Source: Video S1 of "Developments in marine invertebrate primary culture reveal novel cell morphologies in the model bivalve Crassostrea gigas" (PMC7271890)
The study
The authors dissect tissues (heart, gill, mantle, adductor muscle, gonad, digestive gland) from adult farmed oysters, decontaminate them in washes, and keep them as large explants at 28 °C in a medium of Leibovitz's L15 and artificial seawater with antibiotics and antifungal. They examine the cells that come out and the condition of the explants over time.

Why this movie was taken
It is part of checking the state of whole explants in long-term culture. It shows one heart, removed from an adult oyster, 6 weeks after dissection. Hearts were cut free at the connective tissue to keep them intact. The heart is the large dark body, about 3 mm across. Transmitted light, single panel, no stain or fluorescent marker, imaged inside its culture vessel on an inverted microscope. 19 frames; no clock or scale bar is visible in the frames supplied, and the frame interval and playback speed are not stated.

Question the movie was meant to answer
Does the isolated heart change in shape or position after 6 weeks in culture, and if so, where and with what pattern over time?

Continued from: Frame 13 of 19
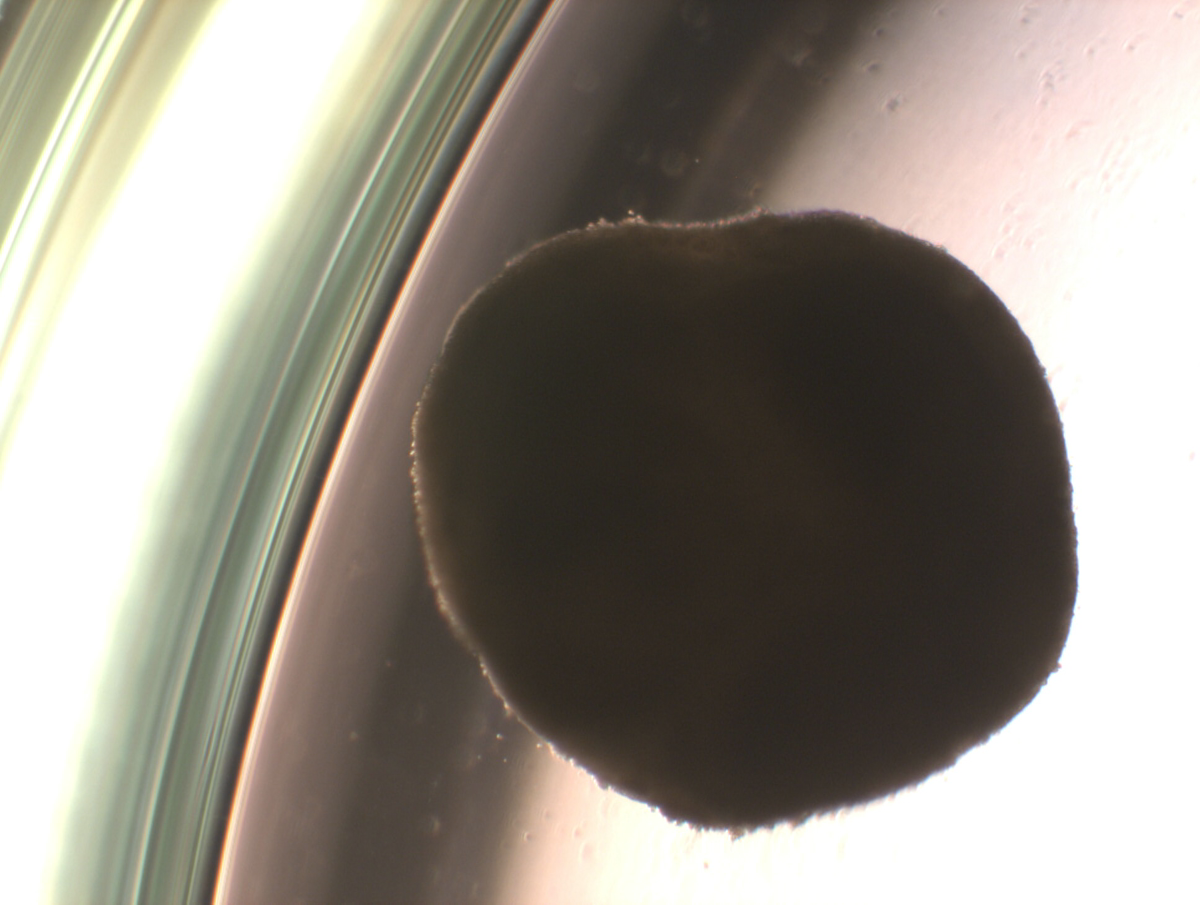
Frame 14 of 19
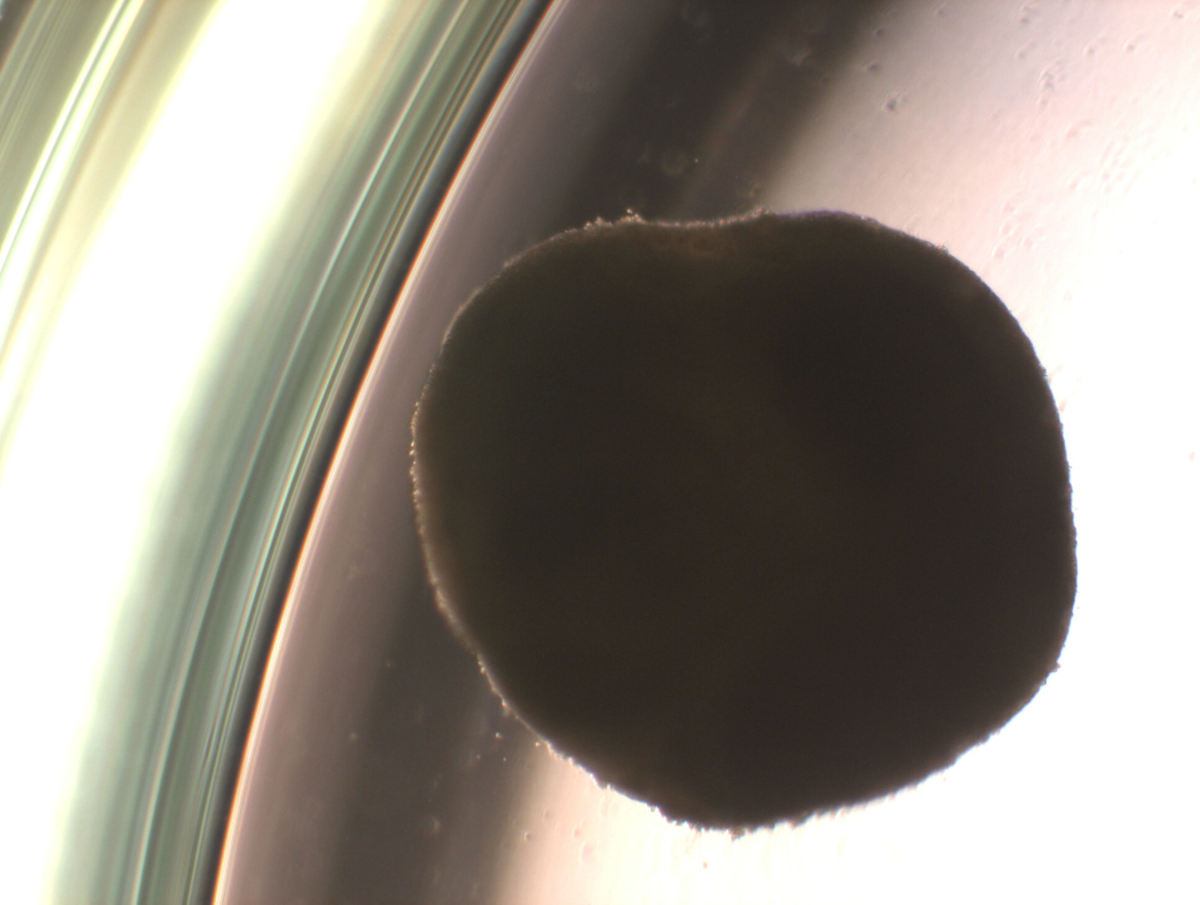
The heart muscle is only about halfway through its relaxation, and the recoil continues. The shoulder facing the vessel wall eases outward again but is still held in by about 20 µm, more than half its peak displacement. The far flank with its lower-corner granule draws in by a further 5 µm, about two thirds of the way back. The distance across the indentation now lengthens more clearly and has regained about half of what it lost, so the bundles spanning it have probably started to let go too.

Each change is small because it covers one frame, but it runs in the same direction and at a similar pace as in the preceding frames. Steady lengthening after a fast stroke fits progressive detachment of cross-bridges as calcium is cleared, with elastic tissue restoring the outline. The organ also continues to lean back toward the vessel wall. The outline now closely resembles the one at the start of the movie, which supports the view that the heart was then at the same late stage of relaxation after an earlier, unseen contraction.

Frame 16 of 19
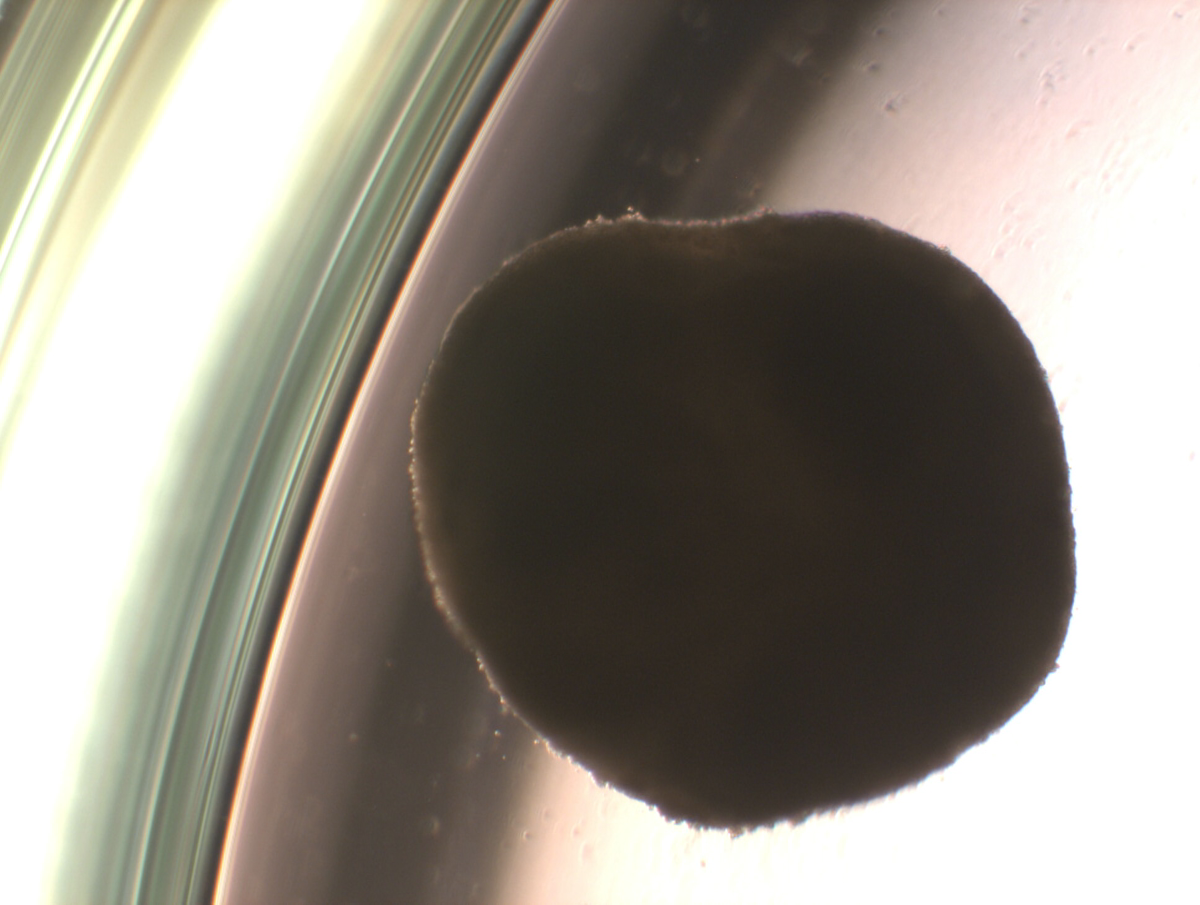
The heart muscle is still lengthening, more gently, and no new contraction begins. From frame 14 to frame 16 the shoulder facing the vessel wall moves out by about another 10 µm, halving what remained of its inward displacement. The lobe crest slides about 13 µm away from the wall, so the tissue across the indentation is almost back to its relaxed length. The far border draws in by only a few micrometres. The border stays sharp throughout, as expected for slow movement, and the distant floor bodies do not move.

This is the tail of relaxation rather than complete rest. Few cross-bridges probably still carry force, and elastic tissue does most of the remaining work, which in the living heart would help the chamber refill. The same slow outward drift of the shoulder and crest was seen in the first frames of the movie. If the beat is myogenic, the muscle membranes could meanwhile be approaching firing threshold, but the movie does not report voltage. With one complete contraction seen so far, neither a rhythm nor a rate can be claimed.

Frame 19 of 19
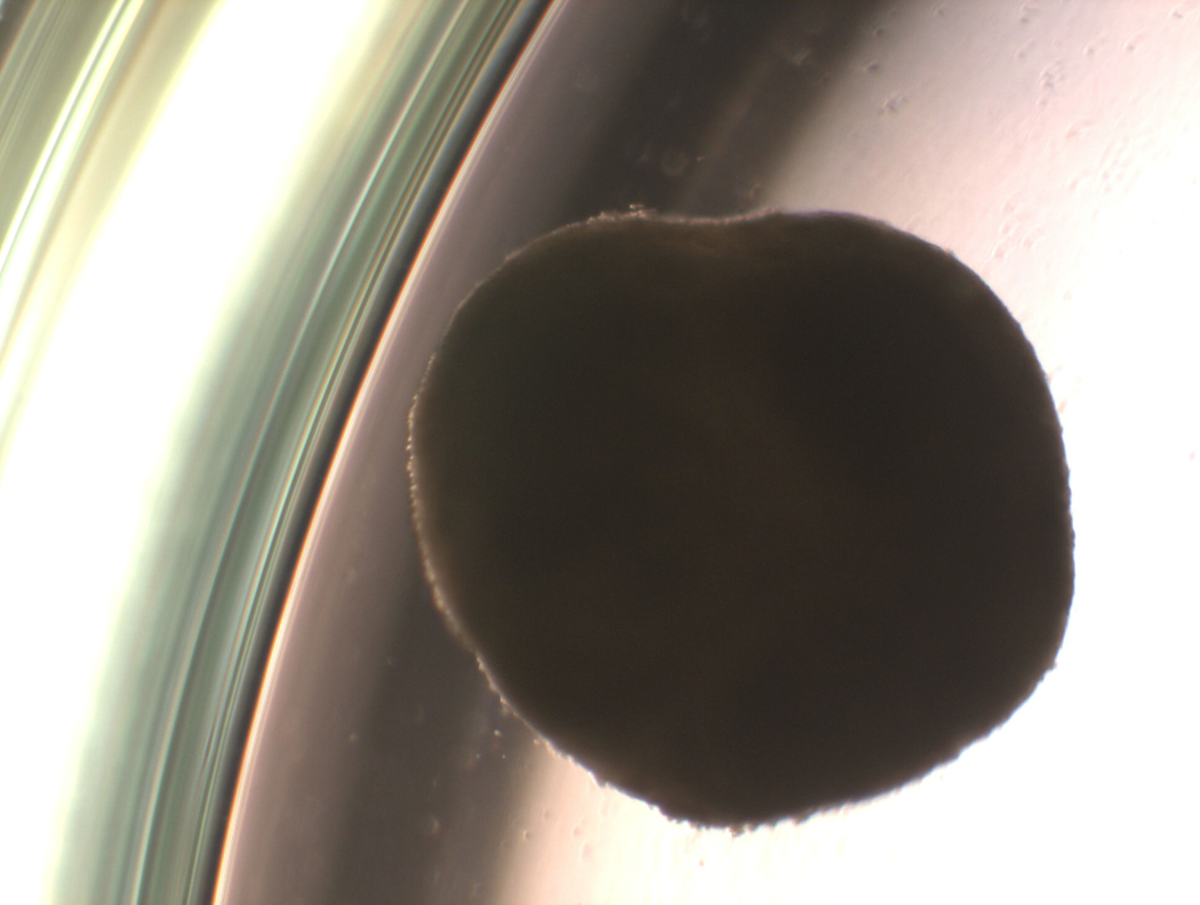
The heart muscle fires a second abrupt contraction in the last frame. Up to frame 18 the slow relaxation runs on until the outline nearly matches that of frame 6, just before the first stroke. In frame 19 the shoulder granules are again smeared into streaks about 50 µm long, pointing away from the vessel wall and starting from their resting positions. The lobe crest is smeared in the same direction, so the tissue is swept sideways and does not converge on the indentation. Most of the border, including the lower corner and lowest margin, is blurred, while the vessel wall and floor remain sharp and still.

This repeats frame 7 in place, direction and extent, after a full relaxation and 12 frames later. The same bundles near the indentation are therefore probably activated again by the same route. A passive roll would need an identical push twice without any movement of the vessel, which makes it unlikely. The recurrence supports spontaneous beating in living muscle, although the second contraction is cut off at its start and one complete interval cannot show that the rhythm is regular.

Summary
The oyster heart is a spongy meshwork of muscle bundles. From other work, bivalve hearts are myogenic: spontaneous depolarisation raises calcium, and actin and myosin shorten the cells without needing nerves. Six weeks after dissection, this heart opens the movie still relaxing, probably from an unseen contraction, and comes to rest by about frame 6. Frame 7 catches a stroke so fast that surface granules near the indentation smear over 50 to 60 µm within one exposure, while vessel and floor stay sharp. By frames 8 to 9 the shoulder facing the vessel wall is drawn in by about 35 µm, the far border pushed out by about 25 µm, and the organ turned by roughly one degree. The sideways sweep of the granules and lobe crest reverses by frame 9, but the shoulder stays in through frame 11, when the tissue across the indentation is about 4% shorter than at rest. Relaxation then runs slowly from about frame 12 to frame 18. Frame 19 catches a second stroke with the same place and direction as frame 7.

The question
Yes: the heart changes both shape and position, by about 1% of its width, and nearly returns each time. Shape change is greatest at the shoulder and indentation, with an opposite movement of the far border and almost no change in projected area. The whole organ also shifts by 20 to 25 µm, its lowest margin sliding along the floor. Small bodies beside it are carried along, while distant ones stay put, so neither stage movement nor a general current explains it. The pattern is a fast stroke, a short hold and a slow relaxation, repeated after 12 frames. Frames 1 to 6 resemble the later relaxation at frames 14 to 18, which suggests a previous contraction about 12 to 13 frames before frame 7. This is good evidence for spontaneous beating by living muscle. Only one full interval is seen, so regularity is unproven, and without the frame interval no rate follows. In another oyster, Ostrea edulis, explanted whole hearts beat rhythmically for up to nine months, so survival at six weeks is plausible [PMC13578407].

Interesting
First, both strokes begin with the same sweep of the surface near the indentation. That could mark a region activated first, perhaps a pacemaker, or simply the least constrained part of an organ jerked as a whole. The repetition is clear, the pacemaker idea speculative. Fast timed recordings with calcium or voltage dyes, then cutting that region away, would test it.

Second, the contraction has two phases: a brief sweep, then a lasting pull in which the tissue across the indentation shortens most around frames 11 to 12 and lengthens later than the flanks. Different bundles, or surviving parts of auricle and ventricle, may act in sequence, but recoil or tilting could contribute; my confidence is moderate for the sequence and low for its cause. Surface beads, imaging from two angles and chamber-specific markers would help.

Third, the heart is rounded, with no chambers to be told apart. Cultured Ostrea edulis hearts also become more compact than in the animal and later gain collagen and altered auricular surface cells [PMC13578407]. Similar remodelling could be stiffening this heart and limiting its small excursion. Confidence is low, since no earlier time point is shown. Sections at several culture ages, with muscle, collagen and viability markers, would show it.

